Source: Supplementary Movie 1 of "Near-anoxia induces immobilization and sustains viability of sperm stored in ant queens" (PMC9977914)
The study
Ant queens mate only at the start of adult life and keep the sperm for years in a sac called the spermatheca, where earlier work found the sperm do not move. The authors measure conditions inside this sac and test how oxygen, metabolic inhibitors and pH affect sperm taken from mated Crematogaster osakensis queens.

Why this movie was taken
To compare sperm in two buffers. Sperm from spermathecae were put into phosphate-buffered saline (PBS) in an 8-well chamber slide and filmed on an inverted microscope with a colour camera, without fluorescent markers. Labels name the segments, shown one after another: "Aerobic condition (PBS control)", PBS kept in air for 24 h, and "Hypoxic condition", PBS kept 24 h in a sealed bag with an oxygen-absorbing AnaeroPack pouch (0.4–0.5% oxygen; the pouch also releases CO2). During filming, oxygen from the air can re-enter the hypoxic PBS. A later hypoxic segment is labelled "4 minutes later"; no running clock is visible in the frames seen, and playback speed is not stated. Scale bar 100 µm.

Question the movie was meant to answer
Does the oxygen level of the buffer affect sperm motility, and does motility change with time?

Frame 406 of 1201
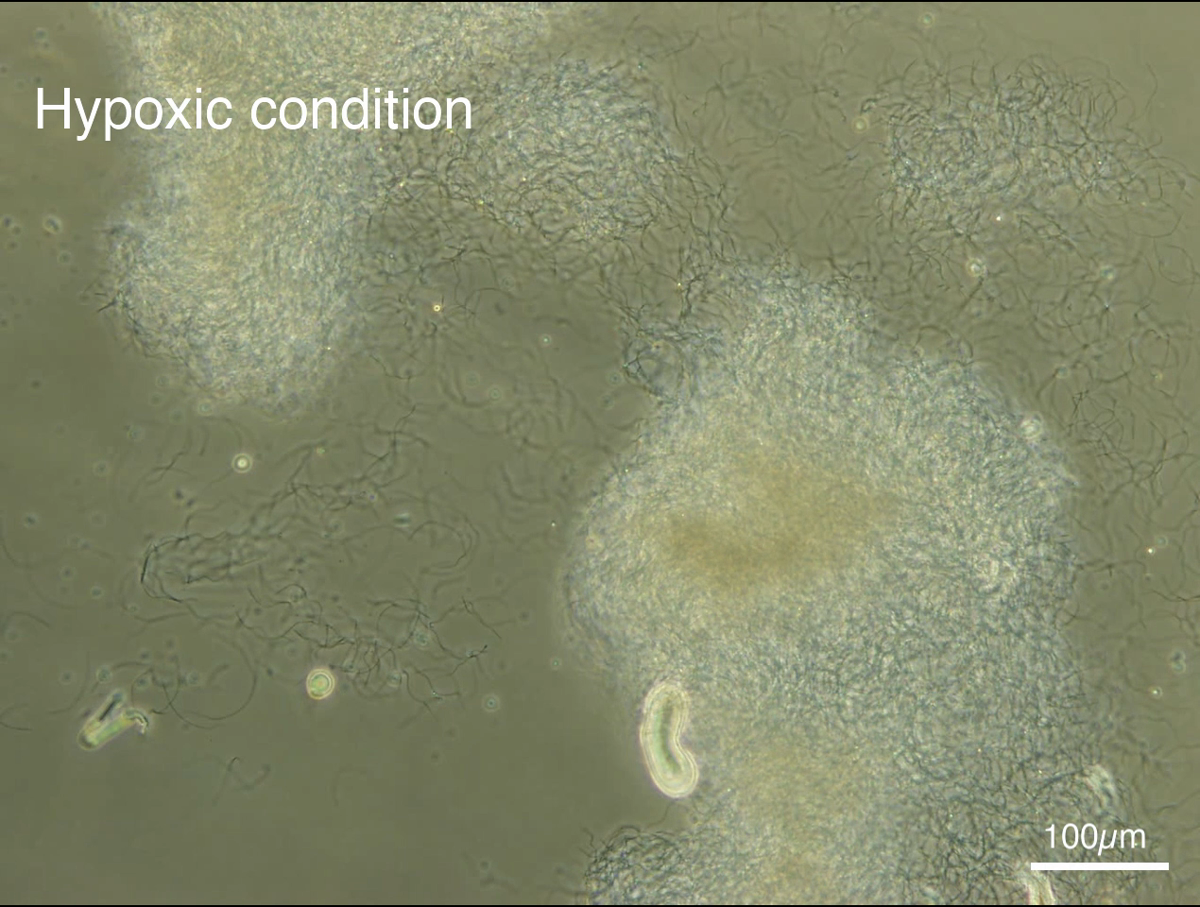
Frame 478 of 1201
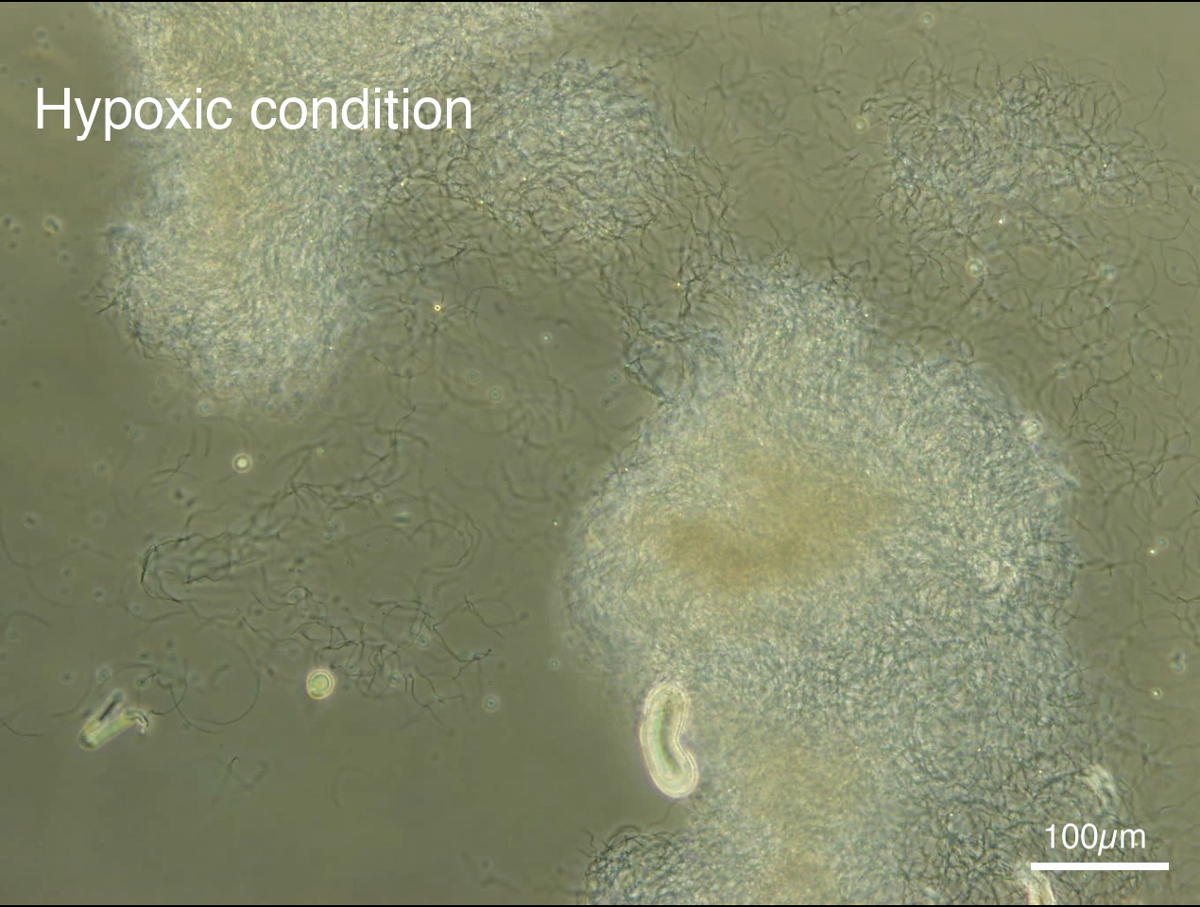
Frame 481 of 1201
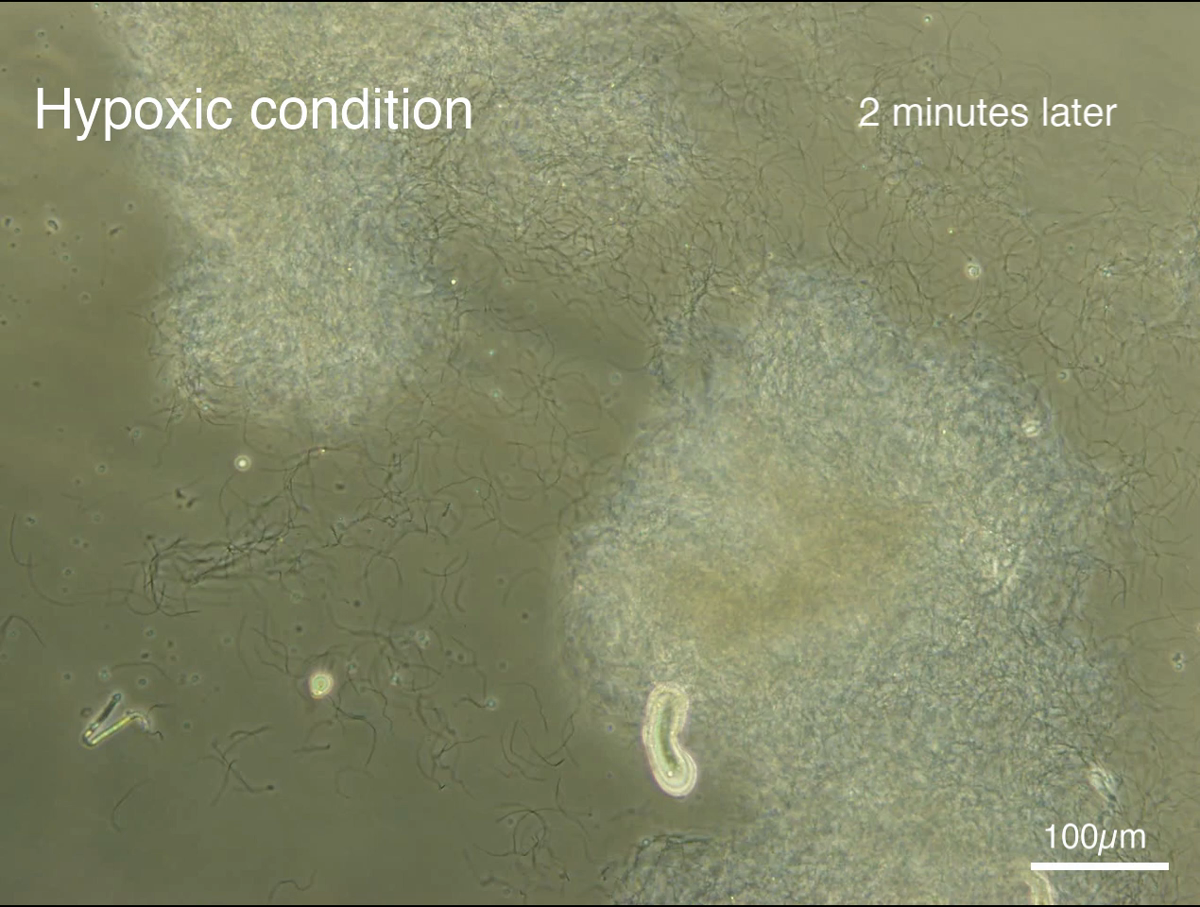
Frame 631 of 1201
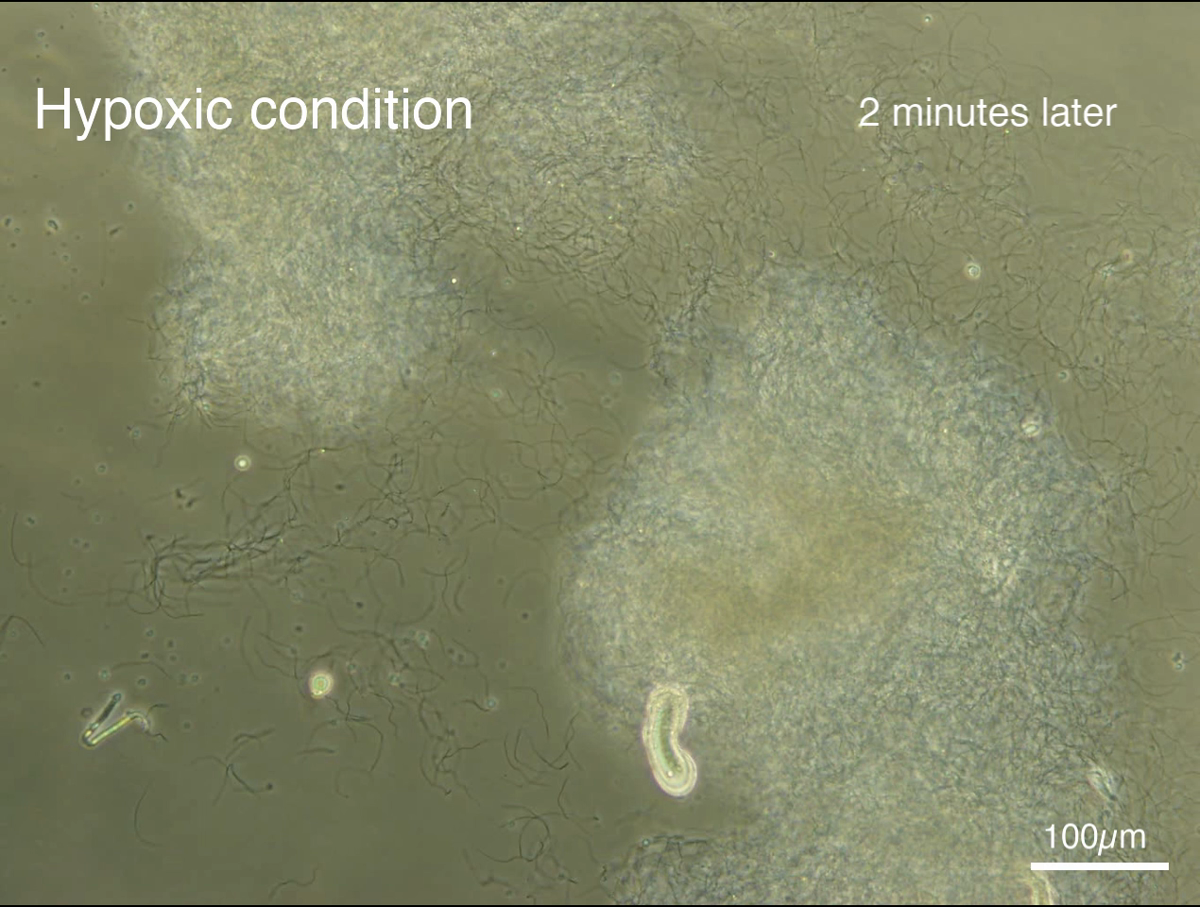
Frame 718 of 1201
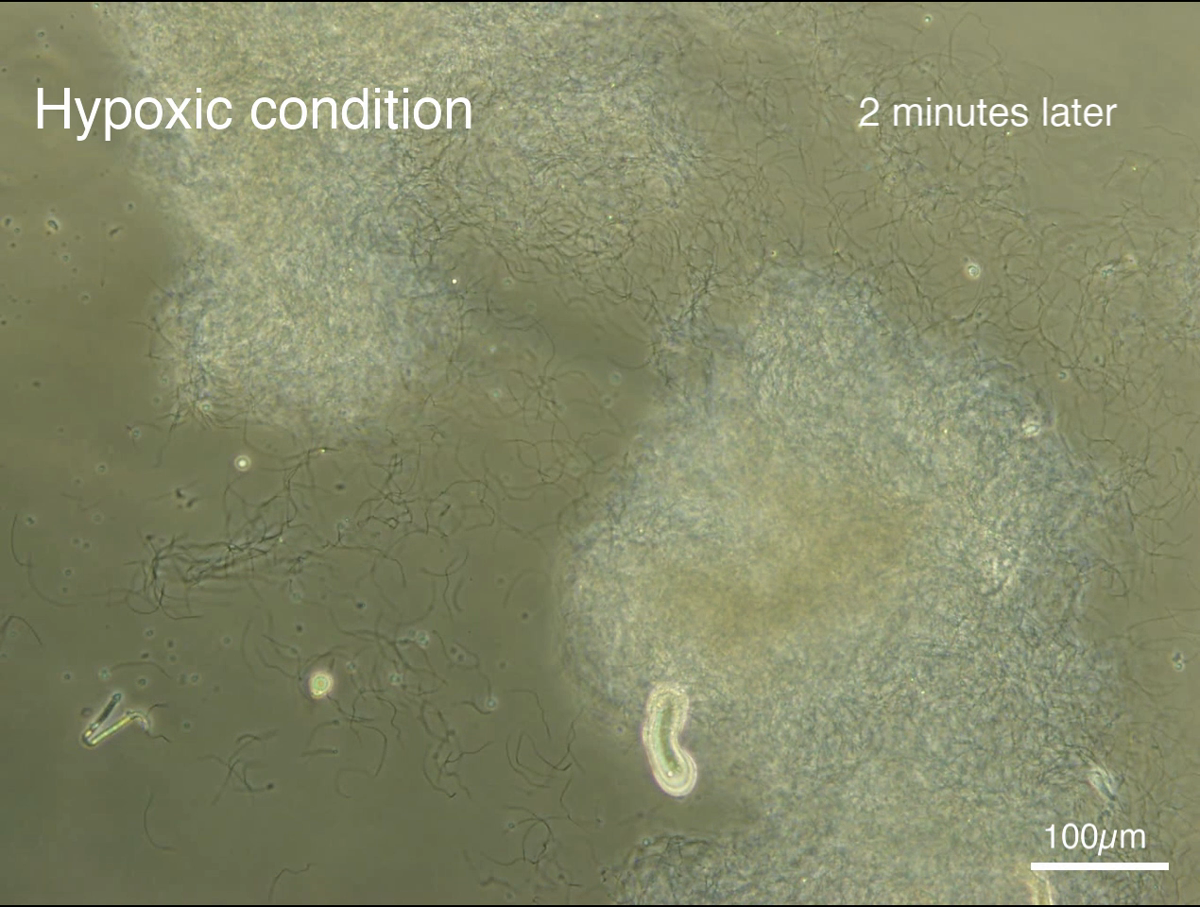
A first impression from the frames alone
The sperm masses loosen before packed sperm become vigorous. Frames: across the unfilmed gap before the two-minute label, the two small patches nearly lose their outlines into a spread lawn of sperm, the tangle loses its lower loop and the large mass's centre pales. The two-minute clip then shows only weak motion (the notes put flank texture change at about 2% before the gap, 5% after it, and 15% and 33% later). Much of the spreading thus comes before the main rise in movement. Inference: loosening may be partly passive, such as a spermathecal secretion dissolving or swelling in PBS, and may let buffer and oxygen reach the cells. That would reverse the simple order in which beating frees the sperm. This gap is also the longest one, and the focus changed across it.

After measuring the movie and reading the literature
Sperm clumps drift and thin before vigorous beating
In one film of ant-queen sperm in low-oxygen buffer, the thickest clump thinned gradually and some clumps slid or widened while the sperm were still nearly motionless, so this early change does not follow their beating, but the film cannot say what causes it.

What cannot be shown comes first. No movie follows immobilised sperm, or one mass without a break, so the cause of the early loosening is untested. All that follows is one sample.

Ant queens keep sperm motionless. Here, masses in low-oxygen buffer wake over about four minutes. The first reader saw them look looser at two minutes, before strong beating, and suggested that loosening may be passive.

The order is right. Texture change in the flank over 30 frames is 2.7, 4.5, 14 and 33% in the four clips, while debris hardly changes. The brown core of the large mass is paler after the gap.

Of the four places named, though, one did not behave as described: the patch above the large mass became brighter and less crisp, not absent. A second, the separate patch, was already being carried right and downward in the first clip, and textured material later sits at the right edge in that direction. The drift had nearly stopped by two minutes, and I did not track that material. The upper mass slid the same way and also widened. Focus moved: floor debris sharpened by about a fifth, and blurred strands are visible between masses beforehand, so part of the 'lawn' was revealed, not formed.

Core colour pales within four of four hypoxic clips, near 0.03 units per 1000 frames (0.015-0.049 by choice of box), while fast texture change in the core rises about ninefold. So this thinning does not track beating. That supports the weaker half of the interpretation: early loosening is partly passive. Colour as a measure of thickness is my inference, and core brightness does not follow the same course.

Some results oppose a pure drift account. The large mass gained 44 pixels on its right side, where drift was almost nil. That fits relaxation, settling or a swelling secretion, or a threshold moved by refocusing; textured area hardly changed (59.7 to 60.9%).

Sulfite movies show outlined clumps after two and eight hours without oxygen, which speaks against rapid complete dissolving, but starting sizes are unknown.

The paper reports delayed motility, with no figure for this test, and I found no mention of loosening. The same group had noted viscous spermathecal fluid that might affect motility, and Lasius sperm bundles grow more active in saline with time. What is left as new is small: thinning and widening ahead of strong beating, in one sample, probably mostly physical and exaggerated by a cut and a refocus.

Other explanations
1. Swelling or dissolving of a viscous spermathecal secretion (first reader): about 25%. For: core pales at a similar rate when sperm are almost still; widening without drift; fluid of this species is viscous by personal observation (PMC5519678). Against: outlined clumps remain after 2 h and 8 h in sulfite PBS, though under a coverslip and with unknown starting size.
2. Weak or intermittent beating frees the sperm: about 15%. For: the first clip is not fully still (core decorrelates 7.7% in 30 frames); short-lag motion in the flank doubles by 2 min. Against: the core pales as fast in the first clip, before that rise.
3. Focus or exposure alone: about 5%. For: sharper landmarks, texture loss in both masses. Against: drift and paling within clips at constant focus. It does explain part of the 'lawn'.
That loosening lets oxygen in and so starts beating is untested; air enters over the same minutes, so order alone cannot show cause.

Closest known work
Nearest: PMC5519678 (opened at search words): same species and group; says the spermathecal fluid is viscous (pers. obs.) and that gland matrix proteins may affect viscosity and sperm motility. Same: a holding secretion. Left as new: only that, in 1 sample, packed sperm thin and widen in buffer before strong beating.
PMC3966874 (opened): Lasius male sperm bundles with a matrix cap become more active in saline as the slide ages. Same: activity rising with time while still bundled. Differs: males, true bundles, no loosening measured.
PMC5134051 (opened): Acromyrmex queen fluids raise sperm motility over saline; no masses.
PMC5238380 (opened): honeybee stored sperm, low oxygen, glycolysis; no dispersal.
PMC9977914: the source, opened.

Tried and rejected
First block-flow script returned nothing; rerun. Uncorrected correlation in Movies 2-3 was confounded by drift and low contrast; replaced by a check. Edge threshold at y=330 right of the large mass failed because the first clip never crossed it. Textured area was nearly flat across the gap (59.7 to 60.9%) and 67% at 4 min; it depends on focus. It speaks against a large overall spread in the first gap, while edge positions speak for local widening; I could not reconcile them. Aerobic core paling disagreed between two boxes (+0.030 +- 0.005 and -0.014 +- 0.011 per 1000 frames), so no aerobic comparison is claimed. Searches for dispersal of stored insect sperm masses found no match.

